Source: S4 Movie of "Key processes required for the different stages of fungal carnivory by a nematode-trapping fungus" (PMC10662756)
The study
The authors follow gene expression in the nematode-trapping fungus Arthrobotrys oligospora after exposure to the nematode Caenorhabditis elegans, then delete selected fungal genes and test trap formation and function. This fungus makes adhesive net traps.

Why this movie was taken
It shows the tep1 strain, a deletion of EYR41_003105, a gene of the DUF3129 family (made in the ku70 background), with C. elegans on the fungal culture. A wild-type movie is the comparison. The image is a single light-microscopy view with no fluorescent marker. In the paper's related counting assay, traps were induced with worms for 24 h on low-nutrient agar, then young adult worms were added for 10 min; it is not stated that the movie used exactly these conditions. The dark object in the first frame is not identified in the paper. A printed clock runs from 00:00:05 to 00:02:18 (read as h:min:s); playback may not be real time. Scale bar 500 µm.

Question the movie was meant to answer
How do nematodes behave when they contact the traps of the tep1 mutant, and what happens to them over time?

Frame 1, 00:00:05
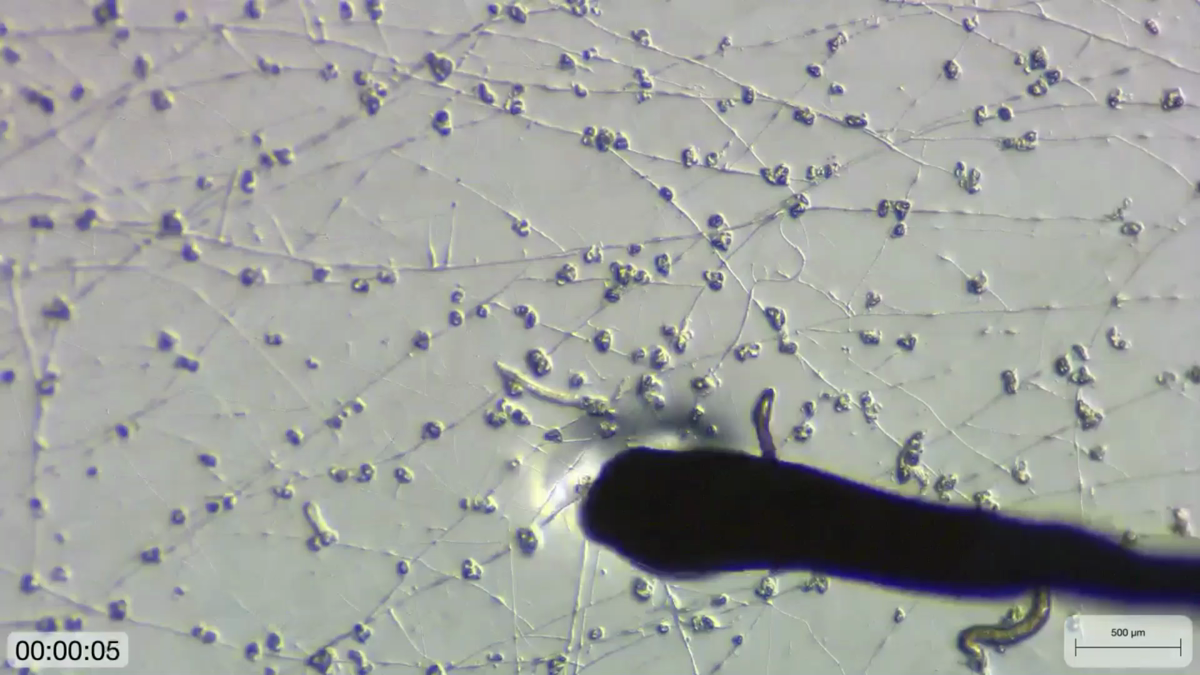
Arthrobotrys oligospora is a fungus that feeds on nematodes when nutrients are scarce. Its thin hyphae sense prey and grow side branches that curl and fuse into looped nets. From other work, trap cells carry an adhesive, fibrous surface layer that holds the worm's cuticle (PMC4778117); the fungus then pierces the cuticle and digests the animal. A *C. elegans* caught by a normal net thrashes vigorously for about 15–20 min, then enters a sleep-like quiescence that its own ALA and RIS neurons help to produce (PMC12205622). DUF3129 relatives in the rice blast fungus act in its infection structure, the appressorium, so the protein missing here probably works at the trap surface or in early invasion. The test separates building a trap from holding prey with it.

The *tep1* mutant has already built its traps: compact, looped clusters stud the hyphae across the whole field, so losing this gene does not prevent trap formation, and the culture had probably met worms before. Several worms lie among the nets. Two project from beneath the dark object, probably a worm pick delivering fresh animals, and a paler, straighter one touches a trap cluster nearby, perhaps left from induction. A single frame cannot show whether any worm is stuck, so capture is still undecided; what matters next is whether worms that touch nets pull free.

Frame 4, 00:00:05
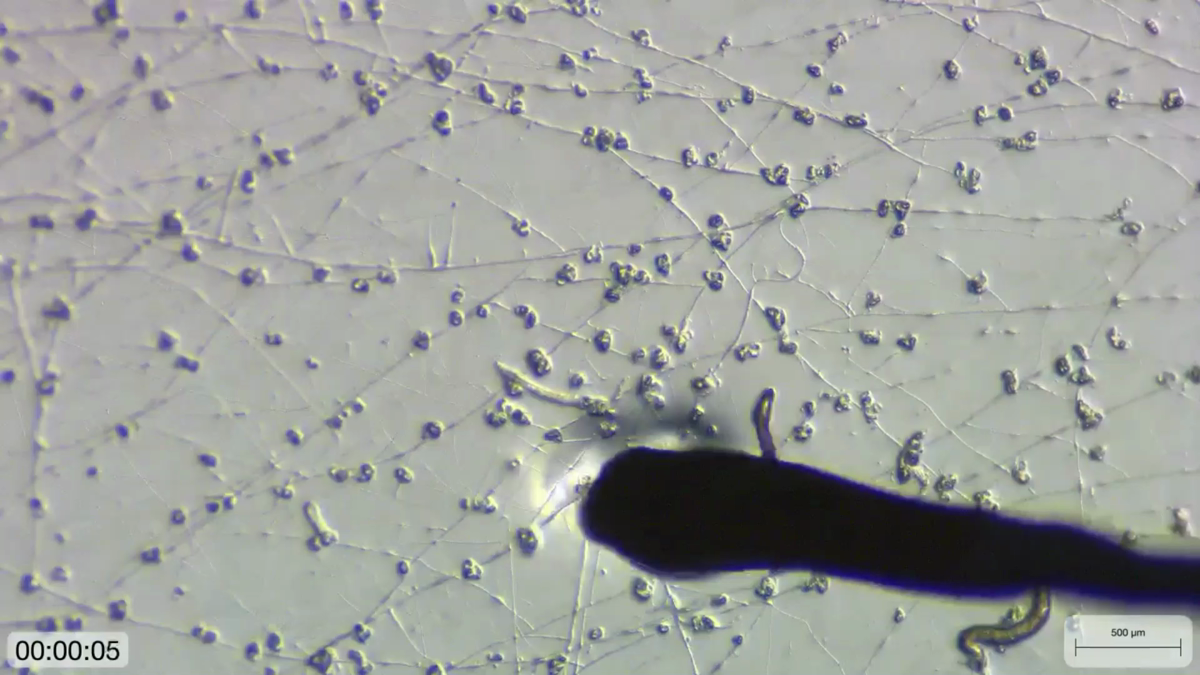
Neither the worms nor the fungus visibly changed: the two worms projecting from under the dark object hold the same bends, the paler worm still lies against its trap cluster, and the nets and hyphae are as before. The clock still reads 00:00:05, so too little time has passed for this stillness to mean anything. A free *C. elegans* can hold a posture for a fraction of a second, so these worms cannot be called stuck, paralysed or dead, and the strength of the tep1 traps' hold remains untested.

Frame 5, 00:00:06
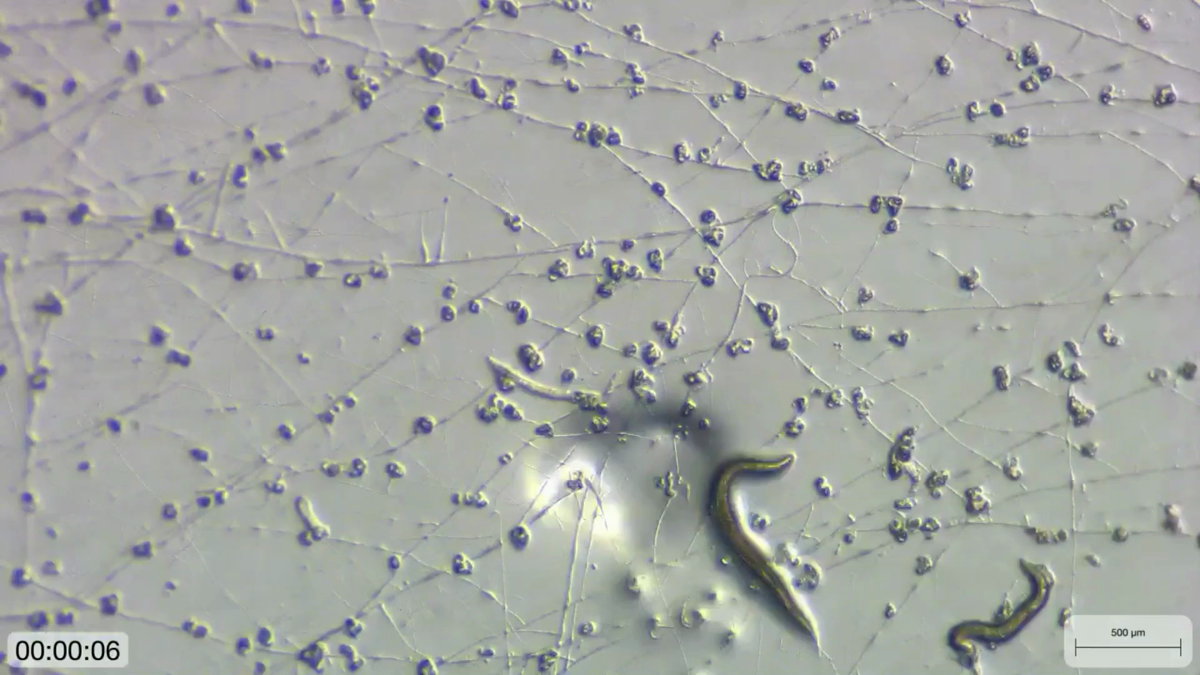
The freed worm is now an intact adult about 1.2 mm long, lying in a deep bend among the *tep1* nets with its flank against or over trap clusters. The dark object has gone, which supports its being a worm pick. The worm's blunt end, probably the head, has shifted by a few hundred micrometres and now bends sideways. Its own muscles could have done this, or the departing pick could have dragged it, so the shift alone does not show escape from a trap.

The smaller worm nearby, now uncovered, keeps its far end in nearly the same place. That could be adhesion or simply a pause. The paler worm still holds its pose against its trap cluster, consistent with an older catch, though this is unproven.

This is the start of the real test: adhesive cells that hold would probably keep the contact point fixed while the rest of the body thrashes, whereas weak ones would let the adult crawl away.

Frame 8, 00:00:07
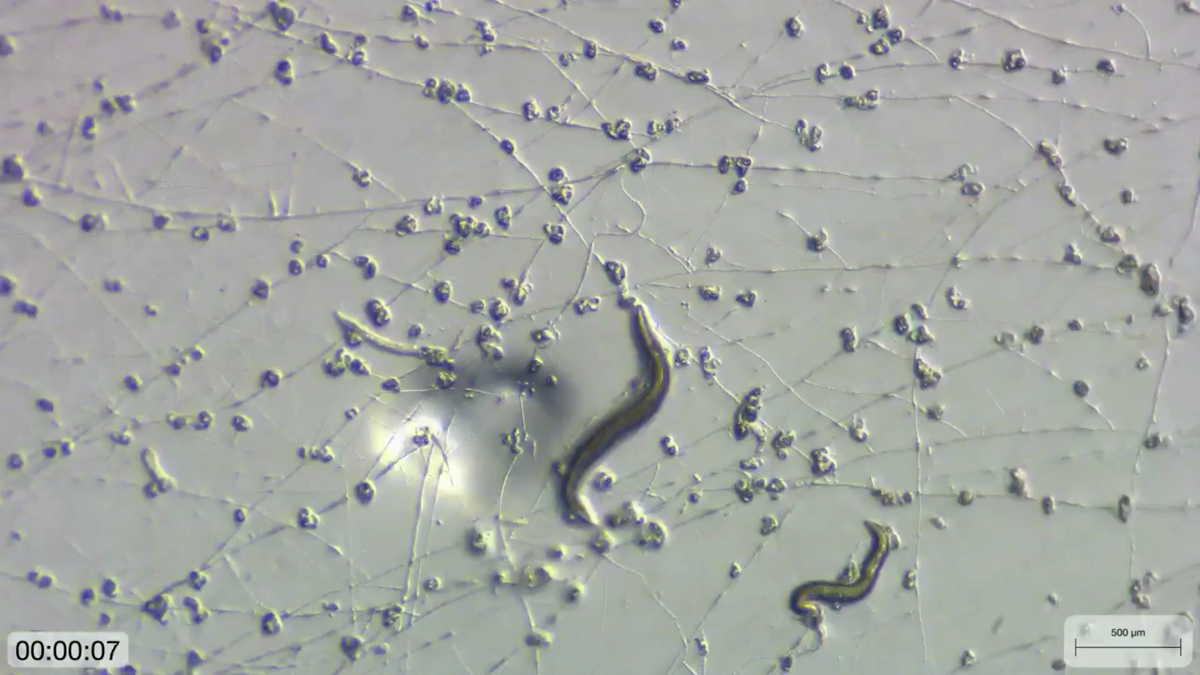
The adult is crawling through the *tep1* nets without being anchored. Relative to the surrounding traps, both its ends have moved about half a millimetre, and its bend has become a shallow S, as expected when body-wall muscles on opposite sides contract in alternating waves. With the pick gone, this shift is better explained by the worm's own muscles than the previous one was. The blunt end, probably the head, leads, so this is probably forward crawling.

The traps that lay along its mid-body are now beside its tail, so that contact did not hold. This fits a weak adhesive surface, but one pass is thin evidence: a wild-type net may also miss a brief touch, and the worm may have slid over rather than pressed into it. Both ends now lie close to trap clusters, giving the fungus new chances to grip.

The smaller worm barely changed pose, and the paler one not at all, relative to nearby nets; whether they are caught or merely inactive remains unresolved.

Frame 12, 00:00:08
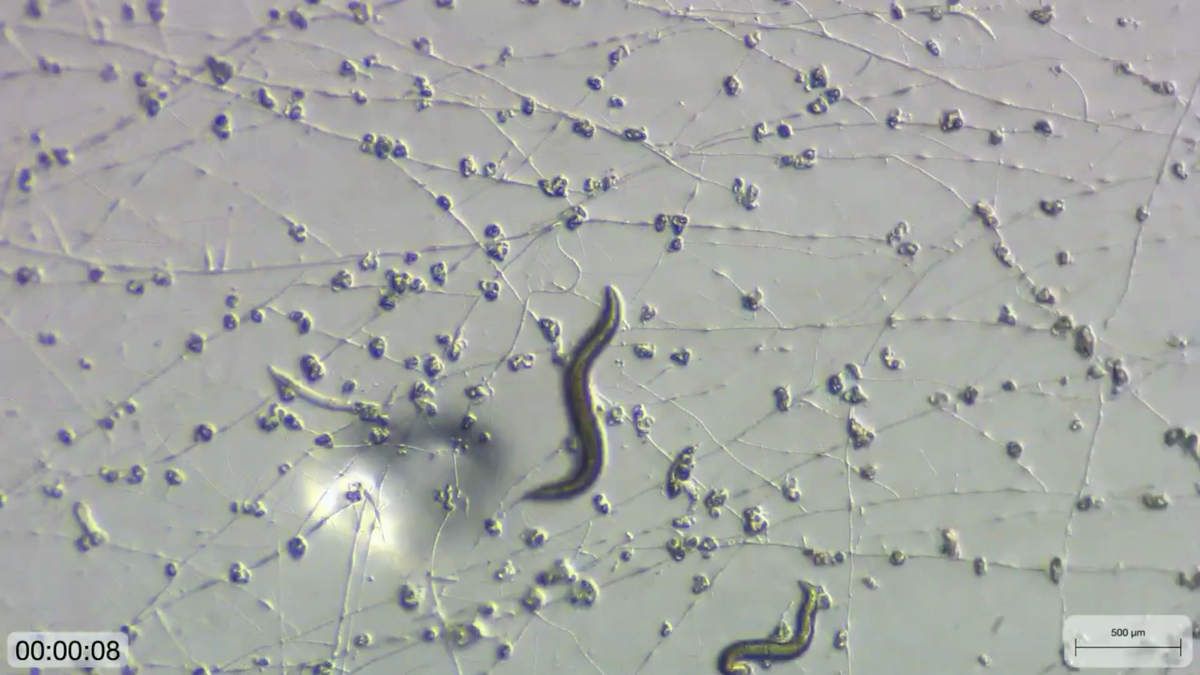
The adult keeps crawling through the *tep1* nets, and two more contacts have failed to hold it. The field was moved, but relative to the traps the worm's leading blunt end and its tapered tail have both advanced about 0.4 mm. The leading end, which touched a trap cluster, has gone past it and now leaves it against the worm's flank; the tail has cleared the traps it lay beside. The bends have shifted along the body, as expected of forward crawling with no fixed point.

At about 0.4 mm per clock second, the worm is moving at least as fast as adults typically crawl on agar, perhaps because handling roused it. The passed trap and its hypha do not look dragged or stretched, so they bore little load. This strengthens the case for weak adhesion, though firm pressing against adhesive cells is unproven and only the wild type can show how often such contacts normally hold.

The visible part of the smaller worm and the paler worm keep their poses, so their status remains open.

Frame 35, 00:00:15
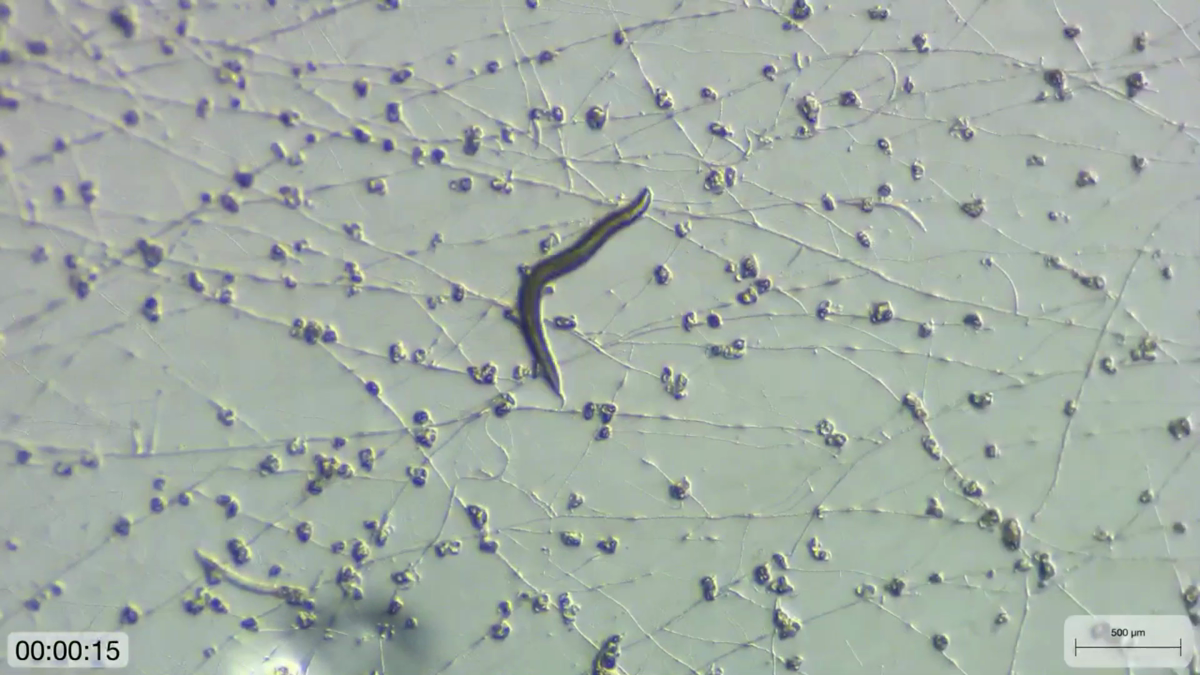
The adult crosses more of the *tep1* net field, slows down, and then nearly stops. Relative to the fixed hyphae, its head and tail have each advanced about 1.4 mm, more than a body length, while bends travelled along the body and the leading end swung from side to side before turning. The traps flanking it at the start are now well behind, so none of those contacts lasted.

The average, about 0.2 mm per clock second, is half the earlier speed, and over roughly the last second the tail and mid-body hardly moved while the head end shifted slightly. Several traps lie against the sharply bent mid-body. Adhesive cells may be gripping there, which would mean *tep1* traps keep some hold, but a pause before reversing, or fading arousal, would look similar. Pulling free or sustained thrashing around that point would separate these.

The paler worm stays in place; the smaller one has left view.

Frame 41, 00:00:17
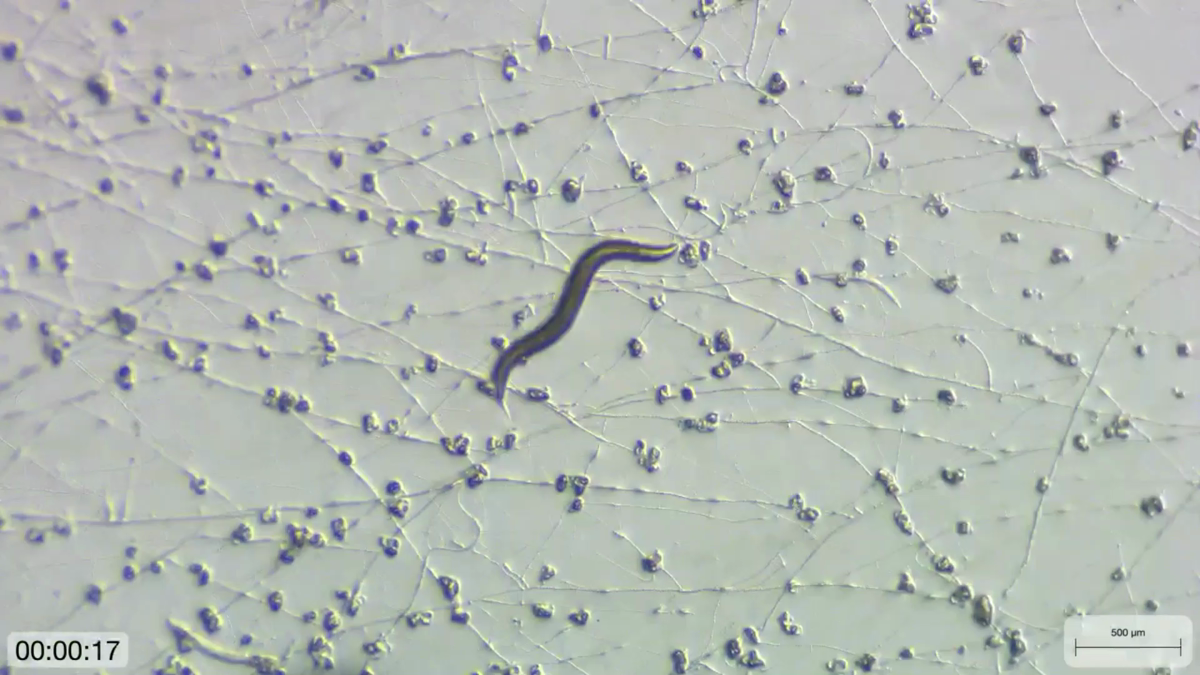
The adult resumes forward crawling, which weakens the idea that *tep1* traps had gripped its mid-body. Relative to the fixed hyphae, its head and tail have each advanced about 0.3 mm, roughly 0.1 mm in the first clock second and 0.2 mm in the next, with no reversal. The head swings from one side to the other while the body bends pass backward, so the muscle wave runs uninterrupted. The traps at the sharp mid-body bend now lie beside its tail, and those beside the tail are behind it; their hyphae show no obvious stretching. The earlier near-stop is better read as a pause of about one clock second.

Its pace, about 0.15 mm per clock second, is still below the start. Light adhesive drag is possible, but fading arousal would explain it too. The head tip now meets another trap cluster, a fresh test. The paler worm remains in place.

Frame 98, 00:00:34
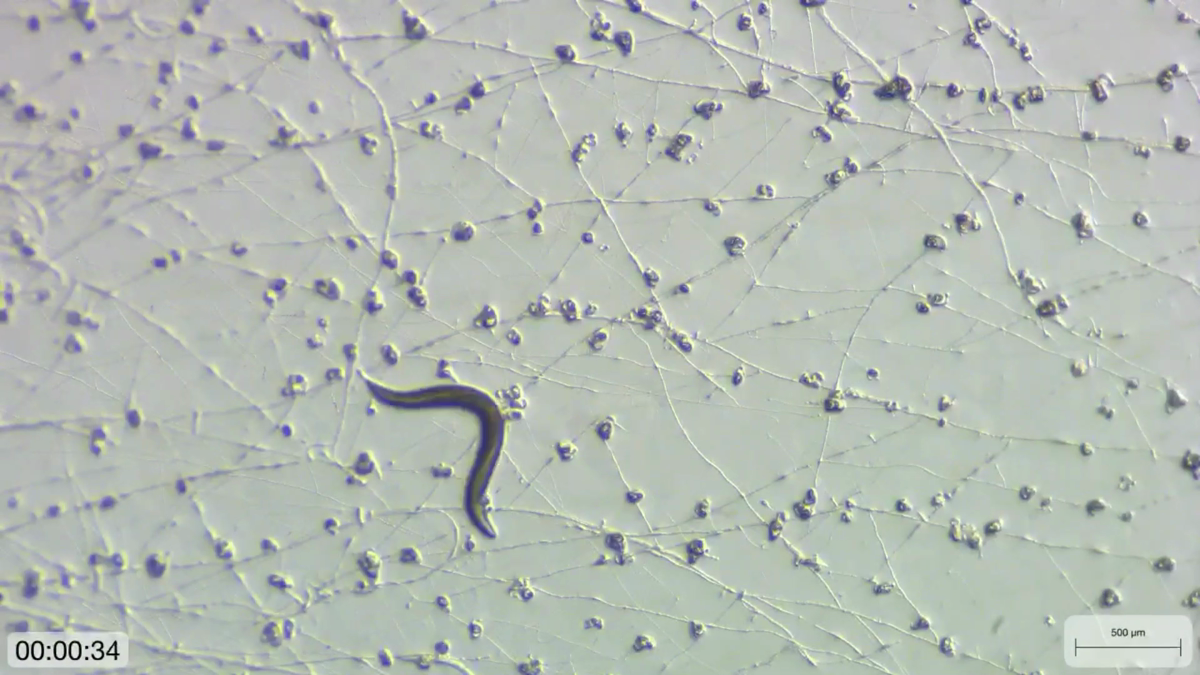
The adult escapes more *tep1* contacts, speeds up, then backs up and begins turning, so its movement is now reoriented but not visibly restrained. The trap cluster its head had just met slid back along its flank by about clock 20. The worm then reached another, large cluster, curved its front end around it and crawled past until the cluster lay near its tail. Its pace rose from about 0.15 to roughly 0.3 mm per clock second, so the earlier slowing was not a lasting loss of drive.

It then backed up tail-first, about half a body length past the same cluster, while its head swung into a new direction. In other work, *C. elegans* uses such reversals and turns spontaneously or after touch; no obvious trap met its nose here, so the trigger is unknown. The cluster now lies at the sharp mid-body bend, but body has slid along it and it kept its position among its neighbours, which argues against firm adhesion. Whether the worm leaves this bend freely is the next test.

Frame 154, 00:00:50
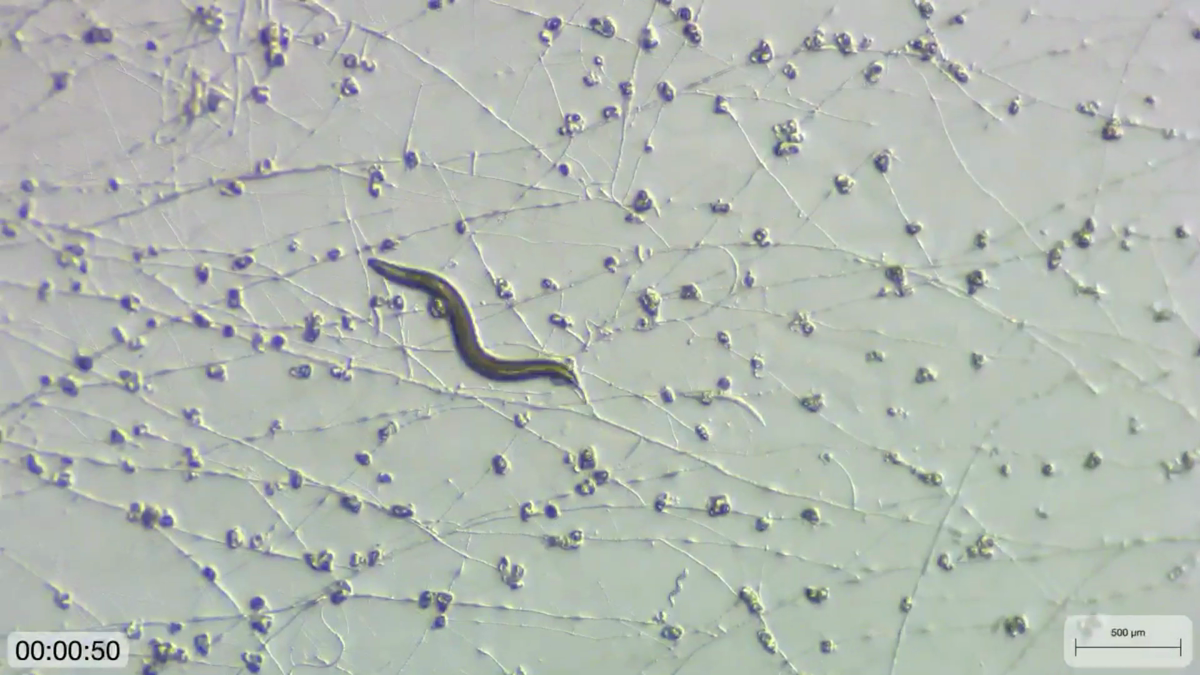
The adult leaves the cluster at its bend freely, so that contact fails as well. By 0:36 it has crawled on until its tail lies beside the cluster, and by 0:39 it is well beyond it. It then backs up tail-first by about 0.6 mm, half a body length, between 0:39 and 0:41, curls into a deep U at 0:42 and by 0:45 is heading almost the opposite way, head first. This sequence of reversal, tight turn and new heading is the omega turn that *C. elegans* uses to change direction, driven by strong one-sided contraction of body-wall muscles; in other work touch can trigger it (PMC3614513), but what triggered it here is not visible.

The tail is beside one cluster at 0:39 and again at 0:42, but in between it travels away and back, so that cluster does not grip it.

Head-led crawling continues at about 0.25 mm per clock second. A trap at the head at 0:48 lies along the flank by 0:50. After about 45 clock seconds of contacts, neither tiring nor lasting attachment is visible, strengthening the case that *tep1* traps hold poorly, pending the wild-type comparison.

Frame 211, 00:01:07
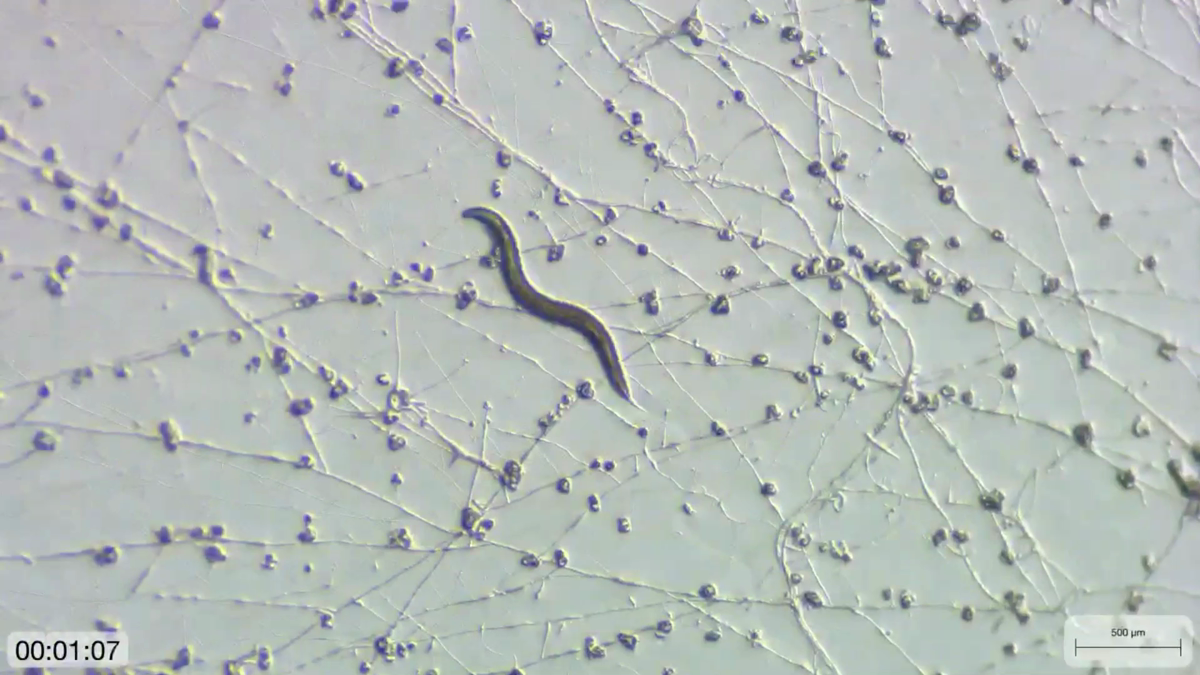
The adult crawls steadily past more *tep1* traps, and even a long contact with a large cluster does not hold it. The cluster lies beside its head at clock 53, against its rear flank at 56 and behind its tail by 59. The whole body has therefore slid past without a fixed point. The cluster keeps its place relative to a nearby hyphal tangle, so the fungus neither stretches visibly nor loses this trap to the worm. This argues against a strong bond that failed because the trap tore off its hypha; weak adhesion between trap and cuticle remains the better explanation.

Pace stays near 0.25 mm per clock second with regular body bends, so body-wall muscle drive shows no fading that would suggest fatigue or paralysis. The clearing with few traps around clock 59 to 62 adds little to the test, but by 67 the worm is among traps again, with new ones beside its front end.

